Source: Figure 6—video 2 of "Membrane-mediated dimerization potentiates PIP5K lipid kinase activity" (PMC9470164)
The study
The authors rebuild lipid phosphorylation reactions from purified proteins on flat supported lipid bilayers on glass, and use TIRF microscopy to test how PIP5K binds membranes and how its activity is controlled. PIP5K turns the lipid PI(4)P into PI(4,5)P2; a 5-phosphatase does the reverse.

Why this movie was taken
It follows a kinase mutant competing with the phosphatase, as a companion to a movie of the wild-type kinase. There are no cells. The reaction contains 1 µM human PIP5KB (D51R), a mutant designed to disrupt the kinase dimer interface, tagged with mNeonGreen; 20 nM DrrA-OCRL, an engineered 5-phosphatase; and 20 nM Cy3-PLCδ, a sensor that binds PI(4,5)P2. The starting membrane is 96% DOPC, 2% PI(4)P and 2% PI(4,5)P2. Two grey panels are shown side by side without labels: probably the kinase on the left and the PI(4,5)P2 sensor on the right (inferred, not stated). The printed clock runs from 0 to 490 s, apparently about 10 s per distinct image. Scale bar 10 µm.

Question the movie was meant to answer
How do the amount and distribution of the mutant kinase and of PI(4,5)P2 on the membrane change over time?

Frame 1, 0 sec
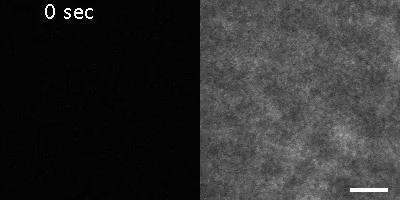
Two purified enzymes are set to compete over one phosphate on a fluid lipid bilayer. PIP5KB adds it to PI(4)P, making PI(4,5)P2, and DrrA-OCRL removes it. In earlier reconstitutions, PIP5K bound its own product, so each PI(4,5)P2 made helped recruit more kinase; the DrrA domain binds PI(4)P, giving the phosphatase a matching loop. Such opposing feedbacks can make a membrane bistable, settling into one lipid state or splitting into domains of both. PIP5K can also dimerize on membranes, which should strengthen binding and perhaps catalysis. D51R is meant to remove that contact, so the movie asks whether a kinase that dimerizes poorly can still hold its ground against the phosphatase.

At time zero the membrane already carries PI(4,5)P2: the Cy3-PLCδ sensor (assuming it is the right panel) is bound across the whole field, as expected from the 2% starting lipid. Its faint mottling has no sharp borders, so the lipid has not separated into distinct domains; uneven illumination or noise could contribute. The presumed kinase panel is essentially black, so little mutant is on the membrane yet, either because it has only just been added or because its binding falls below the display range. Neither enzyme has visibly gained the upper hand.

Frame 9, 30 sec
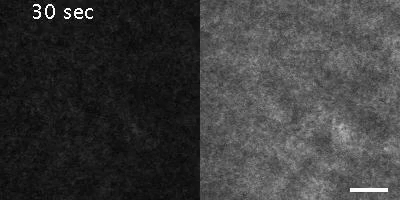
The mutant kinase has probably just reached the membrane. Its panel stays black through 20 s, then shows a faint haze across the whole field at 30 s. A step within one 10 s interval fits reagent flowing in better than slow feedback-driven recruitment, so the earlier blackness most likely meant that the kinase was not yet there. At 1 µM, some of this haze may be unbound protein within the thin TIRF layer, so it cannot all be counted as bound kinase.

PI(4,5)P2 stays broadly steady, with the Cy3-PLCδ sensor still bound everywhere. If the phosphatase arrived with the kinase, it has had too little time to show an effect. The sensor's brighter patch has kept its place since time zero, before any kinase signal, and the kinase haze hints at the same spot. Lipids diffusing freely should blur a patch a few micrometres wide in seconds, so uneven illumination or a fixed membrane irregularity is likelier than a reaction-made domain.

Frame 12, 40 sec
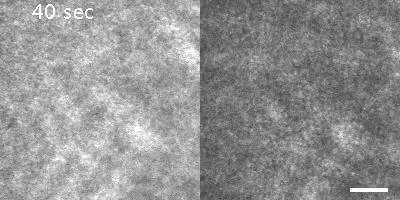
The mutant kinase has loaded onto the whole membrane in one 10 s step, its panel rising about sevenfold from faint haze to bright throughout. Some of that light is probably unbound protein near the glass, but PIP5KB (D51R) most likely also binds the PI(4,5)P2 already there. Impairing the dimer contact therefore need not block initial docking at 1 µM, where weak binding can be offset by concentration.

The Cy3-PLCδ sensor brightens by nearly 30% across the field over the same interval. The simplest reading is that the newly arrived kinase is turning PI(4)P into PI(4,5)P2 faster than the phosphatase removes it, although some kinase light leaking into the sensor panel could contribute. The sensor gain is small beside the kinase gain, so most of this first wave is probably arrival and docking, with product feedback adding at most a part. The kinase is brighter in many of the same patches as the sensor, still without sharp borders, and the sensor's patches have not moved since time zero. That again favours uneven illumination or a fixed membrane irregularity over new domains.

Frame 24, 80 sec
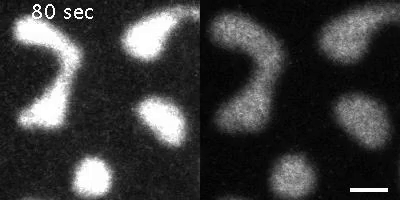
The lipid layer has split into two opposing states, and the phosphatase is gaining ground. The reversal starts before any hole is visible: between 40 and 60 s Cy3-PLCδ and mutant kinase both fall by nearly a fifth, most of all where holes later open. By 70 s sharply bounded holes lack both sensor and kinase. By 80 s the holes have merged, the bridges between PI(4,5)P2 regions have broken, and islands covering about 30% of the field remain. DrrA-OCRL is unlabelled, but it is probably making PI(4)P in the dark zones, recruiting more of itself and spreading as a front.

Inside the islands the mutant kinase brightens strongly, beyond the display range, while Cy3-PLCδ rises only modestly. Product-driven kinase recruitment would explain this, with a higher local PI(4,5)P2 density. D51R evidently does not abolish positive feedback, and in other work this mutant still bound membranes cooperatively as PI(4,5)P2 was made (PMC11405805). Kinase islands also look slightly narrower than sensor islands, perhaps because kinase binding depends more steeply on PI(4,5)P2. The dim kinase signal outside the islands shows that unbound protein contributed little to the 40 s signal.

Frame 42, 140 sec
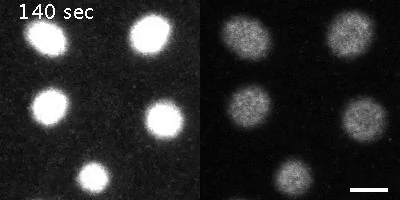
The PI(4,5)P2 islands are rounding up while the phosphatase slowly takes ground from all of them. It first cuts through the thinnest parts: one island loses its tail by 90 s, and the curved island's neck narrows, then breaks between 100 and 110 s, leaving two islands. At a neck or tip, the small PI(4,5)P2 zone loses product to its surroundings faster than bound kinase can replace it.

After the break, the pointed ends retreat while some flanks move outward. The more elongated fragment shortens from about 17 to 13.5 µm yet widens from about 9 to 10 µm, so the kinase is probably regaining ground along its sides. Curvature-dependent reaction fronts could do this without physical line tension, though shape alone cannot exclude phase separation. No island gains area overall: between 110 and 140 s each loses roughly 7–14%, the smallest most. The loss is far slower than before 90 s, perhaps because the limited DrrA-OCRL is spread thin over its enlarged territory. Cy3-PLCδ stays roughly steady inside, and the mutant kinase remains concentrated there, although saturation hides any further recruitment.

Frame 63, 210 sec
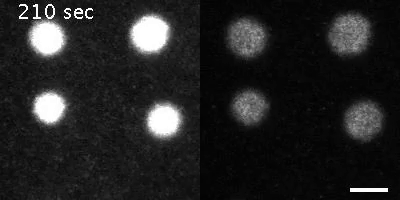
The phosphatase is winning, and it takes the smallest PI(4,5)P2 domain first. The lowest island shrinks in place, faster as it gets smaller: its sensor-marked width falls from about 10 to 7 µm by 190 s. By 200 s the core itself has given way, with Cy3-PLCδ down by nearly half and the mutant kinase below saturation, and by 210 s neither sensor nor kinase remains there. Such acceleration fits a curvature effect: a small disc has more edge per area, so PI(4,5)P2 and kinase escape, and PI(4)P enters along with phosphatase, faster than the kinase core can compensate. Below some critical size, kinase feedback probably collapses.

The four survivors become rounder, and all of them contract slowly, by about 1–2 µm in width since 140 s. None visibly grows as the smallest disappears, which argues against simple coarsening that passes lipid to larger domains and favours net dephosphorylation. Sensor signal inside the survivors stays roughly steady, so they are losing ground mainly at their edges. The mutant thus sustains a PI(4,5)P2-rich state locally, but not its borders.

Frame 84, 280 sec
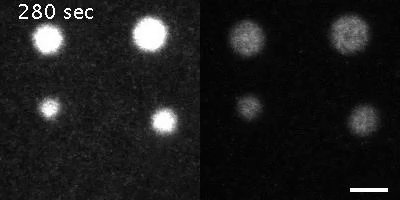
The phosphatase is about to claim a second PI(4,5)P2 domain, again the smallest one left. Its sensor-marked width falls from about 10 to 6 µm, slowly until 250 s and much faster after. By 280 s the mutant kinase inside it has dropped below saturation, while Cy3-PLCδ also dims. The kinase's positive feedback is therefore failing in the core as well as at the edge, probably because PI(4,5)P2 and kinase escape across the rim faster than they are replaced.

A similar acceleration in two separate domains strengthens the critical-size idea. The next smallest is following, from about 10.6 to 8 µm, while the largest shrinks only from roughly 11.7 to 10.5 µm, losing less area than the smallest despite its longer rim. A front of constant speed would not do that, so larger kinase territories are probably closer to balance. None grows, which still favours net dephosphorylation. Inside the other three domains Cy3-PLCδ changes by only a few per cent and the kinase stays saturated. Their cores are therefore intact while their edges retreat, and bleaching cannot explain the dimming of the failing one.

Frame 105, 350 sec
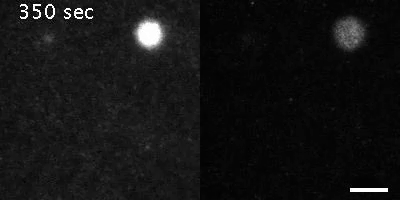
The phosphatase has now overturned three more PI(4,5)P2 domains in strict order of size, and only the largest remains. The smallest is gone by 300 s and the next by 320 s. The third still holds saturated mutant kinase at 330 s, at a sensor-marked width of about 7 µm, but by 350 s just a trace of kinase is left and Cy3-PLCδ is barely detectable.

Each domain shrinks gradually, then loses its core within about 10–20 s at a similar width, roughly 6–7 µm. That repetition at different times supports a critical size below which kinase feedback cannot replace the PI(4,5)P2 lost across the rim.

The last domain narrows from about 10.4 to 8.5 µm, faster than before, while its interior sensor signal holds fairly steady and its kinase stays saturated. Large size therefore delayed loss without giving stability. It does not grow as its neighbours vanish, again pointing to net dephosphorylation; by this pattern, it will probably collapse soon.

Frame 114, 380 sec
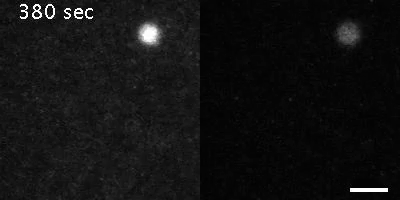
The phosphatase is closing in on the last PI(4,5)P2 domain, which now follows the same path as the others. The third domain's remaining kinase trace is gone by 360 s. The survivor's sensor-marked width then falls from about 8.5 to 6 µm in widening steps, roughly 0.6 µm in the first 10 s and 1.1 µm in the last. It contracts almost concentrically, as expected if PI(4,5)P2 is lost around the whole rim.

Acceleration with no other domain left in view suggests that it does not depend on nearby domains. It is steeper than curvature alone would give: if rim speed rose simply as one over radius, area would vanish at a constant rate, yet the area lost per 10 s rises by about half during these 30 s. The boundary zones, where lipids and enzymes exchange, may now reach the core. The mutant kinase's saturated core has narrowed sharply, and Cy3-PLCδ dims slightly inside. Yet the centre still holds abundant kinase, so feedback has not collapsed, although the domain has reached the width where the others failed.

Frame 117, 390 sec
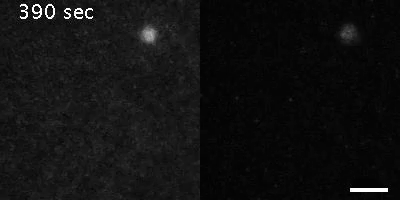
The last kinase-held domain is now collapsing from within: its positive feedback has begun to fail at the core. In 10 s the mutant kinase at the centre falls below saturation for the first time, to about 60% of the display range. Cy3-PLCδ loses more than a third of its brightness there, and the sensor-marked width falls from about 6 to 4 µm. Earlier, the rim retreated around a nearly steady interior. Bleaching would not dim both signals so abruptly after minutes of slow change.

This fifth collapse again begins near 6–7 µm, although this domain started larger and had no neighbours left in view, so size predicts failure better than elapsed time or surroundings. PI(4,5)P2 is probably leaving across the rim, to be dephosphorylated outside, while incoming phosphatase attacks the centre. Lipids in supported DOPC bilayers, diffusing at about 2–3 µm² per second (PMC5449062), would disperse a spot this small within seconds. The domain therefore outlasted passive spreading only while kinase kept remaking PI(4,5)P2. One image cannot tell whether some synthesis continues or the last lipid is already scattering.

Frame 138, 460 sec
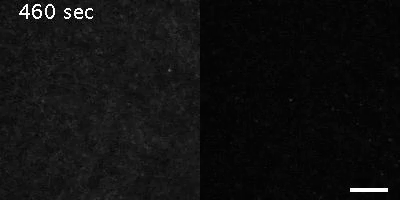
The phosphatase has won the whole visible membrane, and the kinase does not recover. The last domain, still about 4 µm wide at 390 s, is gone from both signals by 400 s. Once feedback failed, free lipid diffusion could scatter a patch that small within seconds, so the final disappearance is probably dispersal as well as dephosphorylation on the spot.

From 400 to 460 s nothing regrows. Cy3-PLCδ stays near background, so little PI(4,5)P2 remains, and the mutant kinase keeps only a dim, even haze, probably mostly unbound or briefly docking protein. Kinase is evidently still present; what it lacks is enough product to hold it on the membrane. DrrA-OCRL, held by PI(4)P, probably erases any new PI(4,5)P2 before feedback can start. A few persistent specks seed nothing and are likely stuck protein.

D51R therefore supports local feedback that lasts minutes but loses here. In the companion movie, wild-type kinase at only 50 nM, against the same phosphatase and starting lipids, still holds PI(4,5)P2 domains over nearly half its field at a matching time. That makes the mutation the likely cause of the defeat, with weaker dimerization the probable but unmeasured reason.

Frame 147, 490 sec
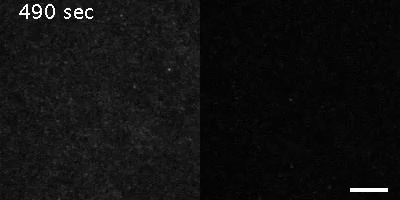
The membrane stays in the phosphatase-won state, with no visible change through 490 s. Cy3-PLCδ remains near background, so PI(4,5)P2 is still scarce, and the mutant kinase shows only its dim, grainy haze. The kinase loaded the PI(4,5)P2-bearing membrane within about 10 s early on, yet has not returned in the 90 s since the last domain vanished. Slow binding therefore cannot explain its absence; the membrane probably lacks enough product to hold it.

The one lasting sensor speck and the one lasting kinase speck lie in different places, and neither spreads, which fits stuck protein rather than seeds of PI(4,5)P2. Any small patch the kinase does make would fall far below the 6–7 µm at which whole domains failed, so PI(4)P-bound DrrA-OCRL probably erases it.

This end state looks stable, but the movie cannot tell true bistability from a phosphatase that would win from any starting lipid mix.

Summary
PIP5KB (D51R) makes PI(4,5)P2 and probably binds it, so product recruits more kinase; DrrA-OCRL removes PI(4,5)P2 and should be recruited by the PI(4)P it makes. Assuming the left panel is kinase and the right is sensor, PI(4,5)P2 covers the membrane at 0 s without kinase. The mutant appears at 30 s and loads everywhere by 40 s, when the sensor also brightens by nearly 30%, probably a brief net gain of PI(4,5)P2. Both signals then fall by nearly a fifth by 60 s. By 70 s PI(4,5)P2-poor holes open, and by 80 s they have merged, leaving islands over about 30% of the field where the kinase is strongly concentrated. A neck breaks between 100 and 110 s, and the islands round up while all slowly shrink. The phosphatase then removes them in order of size: the smallest by 210 s, the next by 300 s, another by 320 s, nearly all of a fourth by 350 s, and the largest by 400 s. Each shrinks slowly, then loses its core quickly, probably because feedback can no longer replace PI(4,5)P2 lost across the rim. Nothing regrows by 490 s.

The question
The movie clearly shows how mutant kinase and PI(4,5)P2 change in this field. Both are broadly uniform once the kinase loads (40 s), concentrate together in islands (80 s), shrink to a few round domains (280 s), then one (380 s), and end near background (490 s). PI(4,5)P2 therefore rises briefly, then is lost, although the mutant sustains local patches for minutes. Kinase amounts inside islands are only partly readable because the signal saturates, and the panel identities are inferred. The wild-type companion movie, with the same phosphatase and starting lipids, ends differently: kinase at only 50 nM, twentyfold less, keeps accumulating in PI(4,5)P2 domains that still cover about 44% of its field at 490 s. The mutant is therefore probably the weaker competitor, though each condition is one field. D51R is not inactive: without phosphatase, another movie of the study shows 10 nM mutant filling every membrane corral with PI(4,5)P2. A charge-reversal mutation at the dimer interface of zebrafish PIP5K1A also gave mostly monomeric protein with low activity (PMC4570271). Dimerization itself is not measured here.

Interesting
1. Domains fail at a similar width. All five were last seen with a saturated kinase core at about 6–7 µm, at different times, suggesting a critical size set by lipid diffusion against enzyme turnover. I am fairly confident of the pattern, less of the cause. In a related wild-type PIP5K and OCRL system, corral size alone could flip the winner (PMC8617498), but there stochastic effects in closed patches were responsible. Test: run D51R against the phosphatase in corrals of graded size, which removes loss across the rim, or slow lipid diffusion.

2. The kinase occupies narrower domains than the sensor (80 and 280 s), although saturation should widen its apparent edge. Kinase binding may depend steeply on PI(4,5)P2 even with the dimer contact impaired; cooperative recruitment of D51R has been reported (PMC11405805). Moderately sure; sensor response or optical blur could contribute. Test: unsaturated edge profiles, and D51R binding across PI(4,5)P2 densities with no reaction running.

3. Islands round up as their necks break and tips retreat. Curvature-dependent reaction fronts could explain this without line tension, but I am unsure. Test: remove both enzymes rapidly mid-reaction. Reaction-maintained domains should disperse by diffusion, whereas phase-separated ones should persist. Labelled phosphatase would show whether it gathers at the retreating edges.

